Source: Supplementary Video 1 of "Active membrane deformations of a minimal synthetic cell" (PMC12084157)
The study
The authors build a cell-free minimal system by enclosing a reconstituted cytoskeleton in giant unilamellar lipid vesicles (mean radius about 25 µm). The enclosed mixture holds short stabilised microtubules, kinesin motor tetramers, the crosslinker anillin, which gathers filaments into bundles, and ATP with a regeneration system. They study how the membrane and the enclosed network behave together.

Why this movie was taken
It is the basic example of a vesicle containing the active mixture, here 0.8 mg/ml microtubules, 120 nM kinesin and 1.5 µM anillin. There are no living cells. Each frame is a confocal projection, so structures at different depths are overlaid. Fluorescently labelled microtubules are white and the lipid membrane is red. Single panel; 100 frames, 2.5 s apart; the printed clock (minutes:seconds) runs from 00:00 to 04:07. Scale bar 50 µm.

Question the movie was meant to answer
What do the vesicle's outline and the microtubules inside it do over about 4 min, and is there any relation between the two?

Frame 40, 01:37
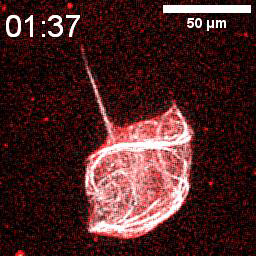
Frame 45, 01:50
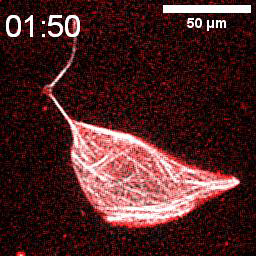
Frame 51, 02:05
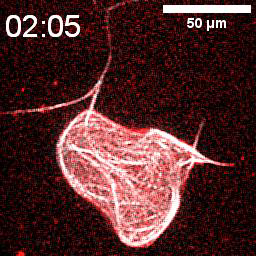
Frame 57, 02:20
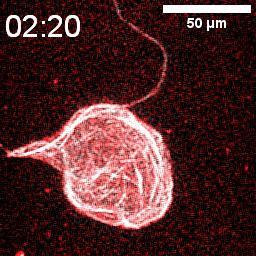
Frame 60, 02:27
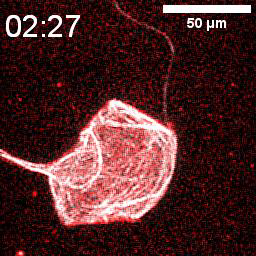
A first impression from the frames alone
A membrane tube branches at a bead, then its junction slides to the body about 30 µm in one step. Seen: the tube kinks at a membrane-rich bead at 01:50. A sprout leaves the bead by 01:52, nearly in line with the outer segment. By 02:00 there is a three-way junction. It moves about 30 µm in one 2.5 s step, the stem shortens from about 40 to 15 µm, and the stem is gone by 02:07, leaving two separate tubes. Known: passive membrane tubes joined at a Y can coalesce or zip to reduce total length under tension. Inference: a bundle slid past the hinge and nucleated the branch, then tension shortened the stem by moving the junction rootward. A branch carrying filaments would be an active, self-made tube network. The apparent 12 µm/s is far above kinesin stepping, so release of membrane tension fits better than motor transport.

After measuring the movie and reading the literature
A membrane tube branches, then its fork jumps
In one artificial cell, a thin membrane tube pushed out by microtubule bundles grew a side branch at a kink, and between two frames 2.5 seconds apart the fork where the tubes met shifted about 33 micrometres toward the body, after which the two tubes separated.

Three things cannot be tested with this material: what happened inside the 2.5 s step, what the membrane tension was, and how single microtubules moved. There is one event in one vesicle, with no independent repeat; 0 of 3 other two-tube tapers in the movie show a resolved slide.

What is seen is nevertheless solid. A microtubule bundle pushes the membrane into a long tube. The tube kinks at a membrane-rich bead from frame 44. A short sprout, rich in membrane and poor in microtubules, is visible at the bead from frame 46. The fork creeps outward, then lies 33 µm away one frame later, while the body shifts 3.4 µm. The stem goes from 38 to 12 µm, back to 17, and is gone at frame 52, leaving two tubes.

The doubt that two tubes merely cross in projection is answered for frame 50 by the authors' Video 2, which rotates it in 3D with the arms still joined.

A second bend already exists at frame 49 nearer the body and seems to persist at 50. Stem, bend and left branch then look like one backbone along which the outer tube's attachment moved. Microtubule signal in the shared stretch does not fall afterwards (444, 542, 391), which speaks against simple unzipping. Against that, stem signal before the slide is close to the sum of the two arms, so unzipping stays open.

My best reading, at about even odds, is that a bundle escaped sideways to make the branch and that tube tension then helped draw the fork toward the body. Arm directions at 49 favour a pull to the stem side, and visible length falls from about 111 to 92 µm. But equal tensions do not balance at frame 50, the fork moves outward again at 51, and the arms leave the frame, so stiff bundles or elastic recoil must share control. The speed, 11-13 µm/s depending on which printed clock is right, is too fast for kinesin stepping.

The source paper shows more than it tells. Fig. 1d closely matches frame 50; Fig. 3c uses this tube for 'poking' but skips the branching; Video 5 holds the sequence. The passages searched mention only tubes that form and retract.

Each ingredient is known: coalesced tethers form three-way junctions, tension slides junctions in the endoplasmic reticulum, and simulated active vesicles sprout unstable forks. What remains is one experimental instance whose fork shifts to the body.

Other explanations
1. Unzipping of two bundles or tubes that shared the stem: about 20%. For: stem signal near outer plus sprout at 47-49. Against: shared-stretch signal did not drop after the slide (444, 542, 391). Foreshortening or simultaneous bundle advance could hide a drop, so this is not excluded.
2. Elastic recoil of a bent stiff bundle, with flow from the turning vesicle, flicks the fork: about 15% alone, likely a contributor. For: curved arms, angles far from 120°, outward move at 50-51, body moving throughout. Against: body step only 3.4 µm.
3. Not one slide: the fork of 49 dissolved and another formed at the second kink within the unsampled 2.5 s: about 10%. For: the second kink is present at 49. Against: both tubes persist with no loose end seen.
4. Tubes crossing in projection: about 3%. Against: 3D view of frame 50; untested at 46-49.
5. Kinesin carrying the fork: about 1%, too fast.
6. Dropped or spliced frame: about 1%; frame differences are even there and the body moves smoothly.

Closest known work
Nearest opened: PMC12709404 (passages), simulated vesicles with internal active filaments: three-way tubular junctions form by active sprouting and vanish when one tube retracts; cites the source paper. What is left as new: a real vesicle, and loss of the fork by its shifting to the body rather than by retraction, in 1 event.
PMC11494354 (opened, passages): ER tubules sprout and tension slides junctions, effective mobility about 0.03 µm/s. Same sequence; differs in being cellular, slower, with tubes pulled from outside.
PMC11900186 (opened, passages): two tubes pulled from a plasma-membrane vesicle coalesce into a three-tube junction, and raised tension makes bulges mainly at junctions. Same fork and bulge; differs in hollow, bead-pulled tubes. It cites Cuvelier, Derényi and Nassoy 2005 on tether coalescence, which I did not open and which is the likely physical precedent.
PMC8741771 (not opened; abstract): membrane tubular networks with mobile junctions are unstable under positive tension.

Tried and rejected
Rejected: projection crossing at frame 50; whole-vesicle movement or frame jump. Weakened, not rejected: two-bundle unzipping (a check against, a check for). Inconclusive: force balance from junction angles, fall in total length (arms leave the frame). Found nothing: other tapers in the movie for a second slide, 0 of 3; searches on nanotube zipper dynamics and tube merging in vesicles. Could not be run: sub-second stacks, tension change, single-microtubule tracking, 3D angles and lengths from raw stacks.

